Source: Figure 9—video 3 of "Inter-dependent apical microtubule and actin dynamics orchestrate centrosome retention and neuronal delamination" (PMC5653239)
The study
The authors film cells in living slices of chick embryo spinal cord to learn how newborn neurons detach from the ventricular (apical) surface of the neuroepithelium, and test what actin, microtubules and the centrosome do in it.

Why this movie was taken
It is the control for light inactivation of the centrosome with the phototoxic protein KillerRed. Here PACT-TagRFP (red, centrosome) replaces PACT-KillerRed, with the same imaging regime; slices received 15 min of green light in total. Cells also carry GFP-GPI (green, cell membrane) and pCIG-Neurog2 (green, nucleus), which promotes neuronal differentiation. Single panel, labelled Pre-Irradiation at the start and Post-Irradiation later, with a printed clock reaching 480 min. Deconvolved maximum intensity projections, one every 10 min; the file has more frames than time points, so some repeat. The apical side is not labelled in the frames seen; no scale is given for the movie.

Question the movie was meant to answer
How do cells with the control centrosome label behave over the 8 h after green light, and does their contact with the apical surface change?

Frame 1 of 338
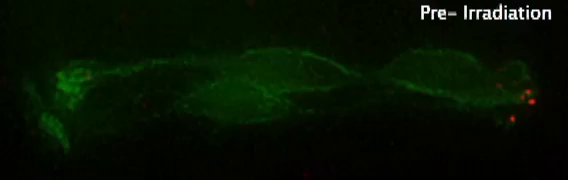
These are neuroepithelial cells of the chick spinal cord, each normally spanning the wall as a thin column from the ventricle to the basal surface. In such cells the centrosome sits in the apical endfoot at the base of the primary cilium, just inside the ring of actin and N-cadherin junctions that anchors the cell. Neurog2 drives cells toward neuronal fate; earlier work shows that a newborn neuron constricts its apical process with actomyosin and sheds the tip, with most but not all of its ciliary membrane (PMC7252506), while retaining its centrosome. The study asks whether the centrosome is needed for that cut. KillerRed on the centrosome would damage it under green light by generating reactive oxygen, whereas TagRFP should leave it largely intact, so this slice tests for effects of the light and the label alone.

Before irradiation, the cells are still elongated and apparently attached. GFP-GPI outlines about three swollen cell bodies at different depths, joined to slender processes, and several PACT-TagRFP puncta cluster in and around the endfeet at one end. That clustering makes this end probably the apical surface, and the brighter, spread membrane at the opposite end probably basal endfeet. The processes overlap in projection, so not every centrosome can be assigned to a cell, and which cells are committed to become neurons cannot yet be told.

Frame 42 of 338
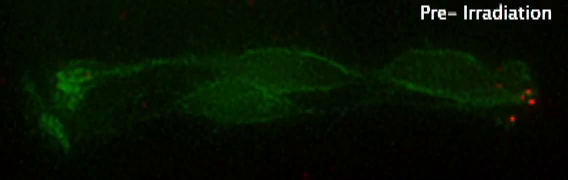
The cells did not visibly change. The cell bodies, the slender processes and the PACT-TagRFP puncta at the probable apical end all keep the same shape and place, and the label still reads Pre-Irradiation with no clock. In living neuroepithelium, membrane usually ruffles and nuclei shift over tens of minutes, so such an exact match most likely means that one pre-irradiation time point is being repeated. It therefore cannot show that the apical attachments are stable over time.

It does fix the baseline for the test: most bright centrosomes lie at the probable apical end, and the membrane there shows no obvious thinning or cut. A faint PACT-TagRFP speck also sits within the probable basal membrane. It may be a weakly labelled centrosome or stray fluorescence, and it is too dim to overturn the apical–basal reading.

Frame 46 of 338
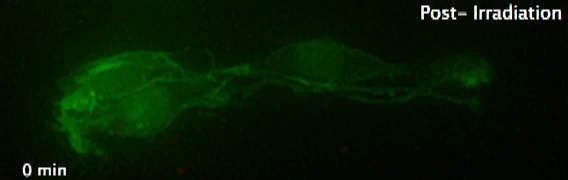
The cell bodies now lie closer to the probable basal side, while slender processes still run back to the probable apical end. Two bodies crowd the basal membrane and a third sits mid-wall. If these are the same three cells, all have moved basally, as happens in other neuroepithelia during G1 interkinetic migration or as a newborn neuron leaves the ventricular zone. The clock reads 0 min, but the gap since the pre-irradiation view is not given, so no speed can be calculated, and slice shift may add to the displacement.

The GFP-GPI membrane still forms endfeet at the apical end, with no clear cut or retraction, so the green light caused no obvious immediate detachment. The PACT-TagRFP puncta there have disappeared. The light probably bleached the TagRFP, so their absence does not mean the centrosomes were lost or moved, but it does mean their positions can no longer be followed here.

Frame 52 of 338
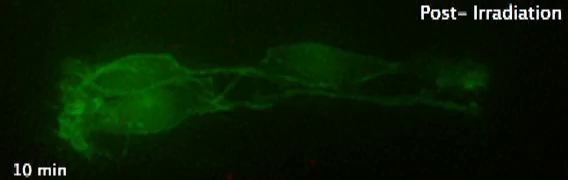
The cells go on remodelling their membranes, mostly at the basal end, with no sign of apical withdrawal. Over these 10 min the GFP-GPI membrane at the probable basal side changes from a compact mass to a wider, more folded fringe that now extends past the upper cell body. Actin-driven protrusion and retraction of basal endfeet would act this fast and suggests the cells are still active after the light, although a small focus shift could add to the change.

The two basal cell bodies stay in place and the mid-wall one barely moves, so the earlier basal displacement is not continuing at a detectable rate. The apical processes have separated slightly along mid-wall. The lower one still reaches its tip at the probable apical surface without a visible break, whereas the mid-wall cell's process fades before the broader endfoot membrane, so its attachment can only be presumed. PACT-TagRFP puncta have not reappeared there, which fits bleaching without saying where the centrosomes are.

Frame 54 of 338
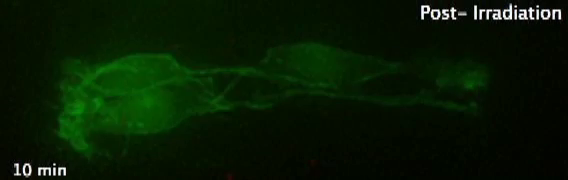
The cells did not visibly change: the clock still reads 10 min, and the cell bodies, processes and basal fringe match down to fine membrane folds. This is the same time point repeated, so it says nothing about whether the attachments are stable or whether basal remodelling has paused.

The apical contacts are not equally clear. One long process can be followed in GFP-GPI to a small terminal swelling at the probable apical surface, so at least one cell probably still spans to the ventricle. The mid-wall cell's process fades before it reaches the broader endfoot membrane. The process is probably just too thin or dim to see there, since a newborn neuron that had shed its tip would be expected to pull its process back, and no withdrawal has been seen.

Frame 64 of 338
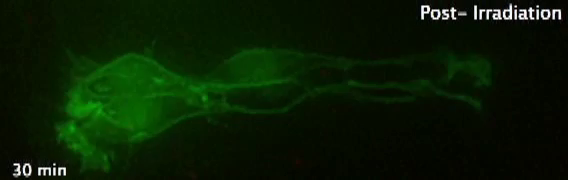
The mid-wall cell is moving its body basally while apparently keeping its apical attachment. Over 20 min it advances in steps of similar size, by more than half its own length, while the two basal cell bodies and the apical endfeet stay almost in place, so slice drift cannot explain it. The earlier note that basal displacement was not continuing no longer holds for this cell.

Its apical process lengthens behind it, and GFP-GPI now traces that process almost to the endfoot membrane. This supports the view that the process was merely hard to see before, rather than cut. In other neuroepithelia, nuclei move basally in G1 through crowding or motor-driven transport; a newborn neuron would move the same way, so fate remains open.

The basal fringe keeps reshaping into lobes and fine protrusions. Cell motility has therefore survived the light, without visible detachment by 30 min. No PACT-TagRFP puncta are clear at the endfeet, so the centrosomes still cannot be followed.

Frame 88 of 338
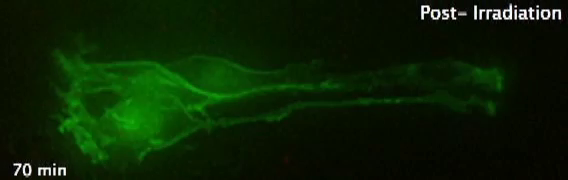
The process tips stay at the probable apical surface while the cells continue remodelling their basal ends. The lower tip broadens by 70 min from a narrow end into a small endfoot, the opposite of the thinning and withdrawal expected before abscission. The lower process also straightens, probably because it comes under tension. The upper basal cell is less clear: its brightly labelled process ends bluntly at mid-wall at 40 min and can be followed a little farther by 70 min, with only fine membrane beyond, so its apical contact may be too thin to see or may be absent.

The mid-wall cell moves its body basally again, mostly by 40 min, then slows beside the two basal bodies. Crowding there may limit it, or its translocation may simply be ending.

At the basal side, the GFP-GPI fringe opens out by 70 min, leaving a gap bridged by thin strands between it and the cell bodies. The endfeet have probably drawn into separate processes, perhaps as the bodies shift slightly apically. The two basal bodies now overlap, which may explain the brighter GFP there, although rising nuclear reporter is possible. No PACT-TagRFP puncta can be placed at the endfeet.

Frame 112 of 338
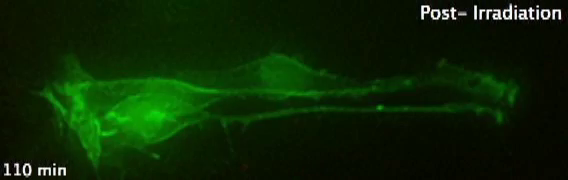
The mid-wall cell has reversed and is carrying its body back toward the probable apical surface, so the slowing noted earlier was a turnaround, not simply crowding or the end of translocation. The body advances at every time point, covering roughly an eighth of the wall in 40 min. The endfeet and basal bodies shift the same way, but less, so drift explains only part of it. By 110 min the body is shorter and bulges sideways. In other neuroepithelia, G2 progenitors return to divide at the ventricle, so this is probably interkinetic migration in a cycling cell, although Neurog2 neurons can also move back and forth before detaching.

Beneath it, the bright part of the upper basal cell's process also lengthens steadily toward the apical endfeet. The cell is either extending this process or filling a thin existing one with membrane.

The apical tips remain at the surface, while the lower process puts out brief side protrusions and then straightens again. The basal fringe, open at 70 min, condenses into a dense band by 110 min, showing that the separation of endfeet was temporary. Active movement without withdrawal argues against early light damage.

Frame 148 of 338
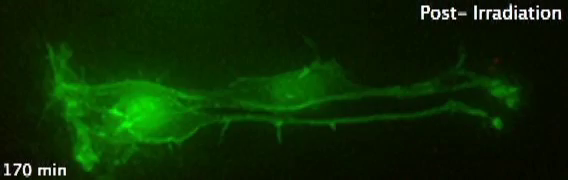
The mid-wall cell's return has stalled well short of the ventricle: its body advances apically until about 140 min, holds there, then slips slightly basally by 170 min while the endfeet stay nearly in place. It has not rounded at the surface, as a progenitor entering mitosis would, so the earlier leaning toward a cycling cell is weaker. A Neurog2 neuron moving back and forth would fit equally well.

From about 150 min its body extends fine protrusions on the apical-facing side, and the lower process carries several short side spikes by 170 min. Both are probably actin-based exploration.

Both apical tips remain in position. The lower process bends near its end and its endfoot condenses into a small knob. This could be early remodelling before abscission, but nothing has been cut or withdrawn, and similar changes have reversed before. Faint PACT-TagRFP specks near the upper endfoot at 160 and 170 min are too weak to identify as a centrosome.

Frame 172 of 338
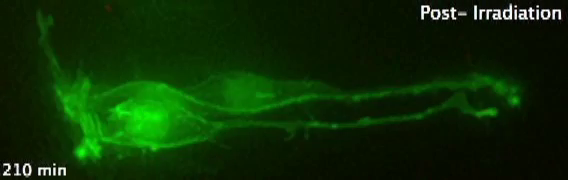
The mid-wall cell has turned around again and is carrying its body basally: it barely moves until 190 min, then covers most of the distance by 210 min while the endfeet and basal bodies stay nearly in place. As it leaves, the protrusions on its apical-facing side shrink into a thin taper, probably as actin-based exploration stops and membrane is drawn along. A second reversal without mitosis fits a Neurog2 neuron moving back and forth, but progenitor nuclei also wander in both directions outside the brief run before mitosis (zebrafish retina, PMC2791877), so fate stays open.

Both apical tips hold their position. The lower endfoot, a small knob at 170 min, curls and broadens by 190 min and forms a longer foot with a membrane web at its bend by 210 min, so its condensation was not a committed step to abscission.

Basally, the fringe gathers into a tighter bundle with parallel folds and sends a long extension along the basal surface. This could be a first axon-like process or simply an exploring endfoot.

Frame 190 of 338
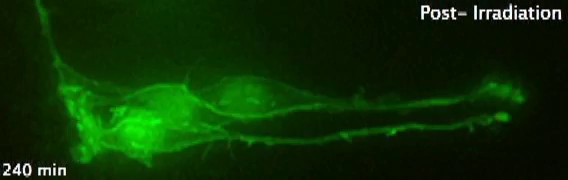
One cell is lengthening its basal extension along the basal surface. Its forked tip, still in view at 210 min, has passed out of the field by 220 min, and the shaft behind it stays thin and continuous to 240 min. It could be a first axon, but in zebrafish spinal cord differentiating neurons send long, transient protrusions along the basal surface while still attached apically, before any axon forms (PMC6584357), and this one looks alike. Actin-driven tip advance would probably build either, but no cytoskeletal label reports it and the parent cell cannot be identified.

The mid-wall cell has paused, its body holding place as it draws out into a spindle. The two overlapping basal bodies separate as one shifts slightly apically, so earlier GFP brightness there owed something to overlap.

Both apical tips remain attached. The lower endfoot resorbs its membrane web by 230 min, leaving a straight process ending in a compact knob, while side spikes come and go along its length. That knob has formed and reversed before, so it is not evidence of abscission. A faint trace of PACT-TagRFP appears at the base of this knob at 230 and 240 min, possibly a recovering centrosome label.

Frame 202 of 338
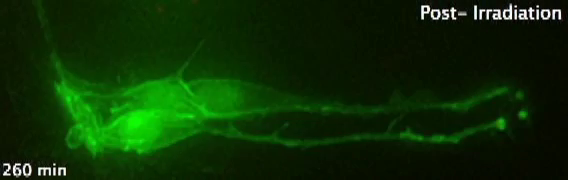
The upper endfoot, which probably joins membrane from more than one cell, is breaking up, the first candidate abscission in this slice. It is broad and lobed at first, then narrows by 250 min as membrane separates into small particles beyond it. By 260 min two GFP-GPI particles lie past the process tips: an inner one just across a gap from the upper tip, and an outer one. Actomyosin constriction of an endfoot could cause this, but a bridge too thin to see, or particles from another cell, remain possible. The upper process has barely pulled back, so detachment is unproven. The lower process still ends in its knob at the same depth, although it has bent and sprouted side protrusions.

The mid-wall cell ends its pause and slips basally, overlapping the upper basal body. A filopodium near their contact grows long by 260 min, so exploration continues alongside apical remodelling. The basal extension remains visible but dimmer. PACT-TagRFP faintly marks the base of the lower knob at both times, probably that cell's centrosome. It cannot be placed in the upper tip or the separated particles, so centrosome retention cannot be tested there.

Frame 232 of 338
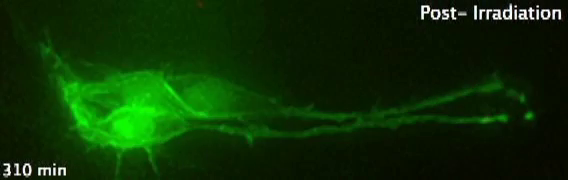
The lower cell is moving its centrosome out of its apical tip while the tip is still joined on. PACT-TagRFP sits at the base of the terminal knob until about 290 min, lies just behind the knob at 300 min, and is about two knob-widths back by 310 min, with GFP-GPI membrane continuous between them. In another control movie from this study a centrosome also passes back through a narrowing neck before the tip is left behind, so this is probably preparation for abscission. The lower process folds its end and ruffles by 280 min, then swings against the upper process and straightens.

The upper candidate abscission remains unresolved: the process slips back slightly by 270 min and then holds, without the sustained withdrawal expected of a freed neuron. The GFP-GPI particles keep their place, and from about 280 min a faint strand links the upper tip to the inner particle. It may be a thin membrane bridge, or the dim process of the mid-wall cell running alongside.

The mid-wall body creeps further basally. The bright basal cell extends two filopodia sideways, and a gap in the basal membrane opens and partly closes. The basal extension draws back until its bright end lies within the field at 310 min, leaving a faint strand along the surface, so it is at least partly retracting.

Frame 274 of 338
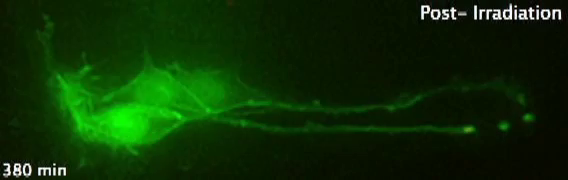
The lower cell now very probably cuts off its apical tip and keeps its centrosome. At 320 min a thin GFP-GPI neck still joins the terminal knob to a swelling behind it. By 330 min a gap separates them, and the gap widens by 380 min as the process slips basally while the knob stays among the older particles, as if held at the apical surface. The knob is therefore the piece being shed. Actomyosin constriction of the neck is the likely mechanism. PACT-TagRFP was already behind the neck before the cut and marks the retracting end strongly from 340 min. The green light and label did not prevent this.

The upper strand now resolves into two processes. The bright one, probably the upper basal cell's, ends in a swollen tip that draws basally across about a fifth of the wall by 380 min, as a freed neuron's would. A much fainter process, probably the mid-wall cell's, continues past it unbroken to the inner particle. The earlier candidate abscission was thus probably real, with the outer particle the likely shed tip. No PACT-TagRFP marks this second withdrawing tip, so its centrosome cannot be followed.

The mid-wall body shows no lasting advance, while the upper basal body shifts slightly apically.

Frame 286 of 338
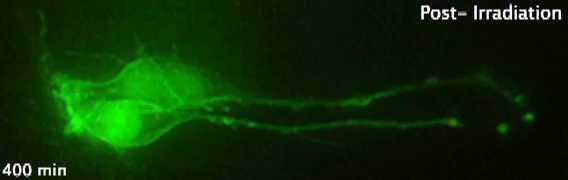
Both cut cells keep withdrawing, as freed neurons should. The lower process tip slips basally at both 390 and 400 min, while the shed knob and the outer particle stay almost in place, so the gap widens. This sustained, one-way retreat strengthens the case for completed abscission. PACT-TagRFP travels with the retreating tip. By 400 min a short point of GFP-GPI membrane extends beyond it, so the centrosome lies just behind the leading membrane. Near the cell body, this process becomes beaded and irregular, probably as slack membrane gathers during withdrawal.

The bright upper process also continues its retreat, its swollen tip now about a quarter of the wall back from the apical side. Beyond it the faint process still reaches the inner particle, so the cell that owns it, probably the mid-wall cell, has not detached. A trace of PACT-TagRFP on the outer particle at 390 min is too weak to assign.

The mid-wall body moves basally again, overlapping the upper basal body. The upper basal body loses its spike and rounds, and the basal fringe gathers into thicker strands. Their membranes therefore remain active, with no sign of light damage.

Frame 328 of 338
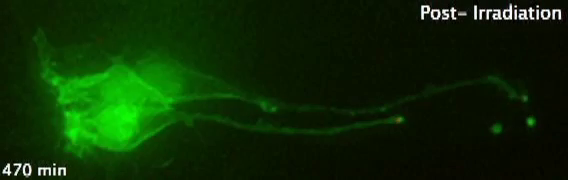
Two cells continue their one-way withdrawal from the apical surface. The lower cell carries its centrosome with it. Its tip retreats by 410 min, barely moves until 440 min, then draws back again by 470 min, so retraction runs in bouts. The shed knob stays in place, and PACT-TagRFP sits at the retreating end in every view. The process smooths as it shortens, its beads and brief side spikes disappearing, which suggests slack membrane is being resorbed.

The bright upper process withdraws farther, about a fifth of the wall over the same time against about a tenth for the lower one, ending in a compact swelling. By 470 min it separates from the faint process near the cell bodies: the bright one leads back to the upper basal cell, and the faint one joins the edge of the mid-wall cell and runs unbroken to the inner particle, which is therefore that cell's attached tip.

The mid-wall and upper basal bodies both settle basally. The basal extension, which had grown back toward the edge of the field, shortens again between 460 and 470 min. Two withdrawals alongside one lasting attachment argue against the light causing general release.

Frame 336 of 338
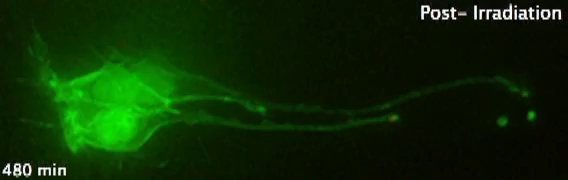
The lower cell ends the recording still withdrawing, its centrosome at the front of the retreating process. From 470 to 480 min its tip slips basally again with PACT-TagRFP at the end, while the shed knob shifts slightly apically, toward the steady outer particle. Tip and knob moving apart confirms they are no longer joined, though the knob may be only loosely held at the ventricle.

The upper basal cell's process has shortened to about half the wall, and its swollen tip has nearly stopped moving. The faint process beside it remains unbroken out to the apical surface, so the mid-wall cell probably stays attached.

The basal membrane opens into separate strands and fine filopodia reach beyond it, probably actin-driven, although a focus shift may sharpen them. The two basal bodies become more distinct.

In this control, then, two of three cells probably cut their apical tips, one of them visibly keeping its centrosome, and all remained motile for 8 h after the light. This shows that the light and label do not by themselves block abscission, but one slice cannot give its frequency.

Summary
Neuroepithelial cells span the spinal cord wall, anchored at the ventricle by an apical endfoot holding the centrosome. Neurog2 promotes neuronal fate, and earlier work shows that newborn neurons use actomyosin to cut off the apical tip and keep the centrosome. Here the cells start elongated, with PACT-TagRFP clustered at the probable apical end. By 0 min those puncta have gone, probably bleached, while membrane contacts persist. The mid-wall cell moves its body basally until about 40 min, apically from 80 to 140 min, then basally again by 210 min, never rounding for mitosis at the ventricle. Endfeet repeatedly spread and condense, and a long basal extension grows from about 190 to 240 min. Around 250–260 min the upper endfoot breaks up, leaving an outer particle; a bright process, probably the upper basal cell's, then withdraws from about 320 min across half the wall by 480 min. In the lower cell PACT-TagRFP moves out of the terminal knob between 290 and 310 min, the knob is cut off between 320 and 330 min, and the tip withdraws in bouts with PACT-TagRFP at its end. The mid-wall cell's faint process still reaches its tip.

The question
Partly answered. After green light the control cells stay motile for 8 h. One very probably loses apical contact by abscission: its knob is still joined at 320 min, separate at 330 min, and left far behind by 480 min (frame 336), with its centrosome at the withdrawing tip. A second probably does so too, judged from its one-way withdrawal, although its cut is hidden by overlap and its centrosome is not seen. The third still appears attached at the end. Contacts did not release together on irradiation (frame 54). So light and label do not by themselves prevent abscission. The movie cannot give its frequency, show that the light has no effect, or test centrosome requirement without KillerRed slices; the apical side is inferred.

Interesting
1. The lower cell's centrosome left the tip before the cut, lying about two knob-widths behind it by 310 min while membrane still joined them. Leaving early would keep the centrosome from being shed, and its passage might permit the final cut. Confidence is moderate to high for the order, low for cause. Imaging centrosome, membrane and myosin every minute, then holding the centrosome in the tip, would test it.

2. The basal extension grew before either apical withdrawal, drew back by about 310 min near the lower cell's cut, then regrew and shortened again. In zebrafish spinal cord, neurons extend transient basal protrusions before detaching and before forming an axon, and carry Delta on them (PMC6584357). Chick neurons may do the same. Confidence is low to moderate; its parent cell is unknown. Single-cell labelling with an axonal marker and a Delta reporter would decide.

3. PACT-TagRFP disappeared, then returned faintly at the lower knob from about 230 min and strongly from 340 min, but not at the other two tips. That centrosome may be loading newly made protein, suggesting it still recruits PACT after the light. Confidence is moderate; a punctum returning to focus could look similar. Repeating the bleaching with full z-stacks, with and without protein synthesis inhibition, plus an independent centriole label, would separate these.

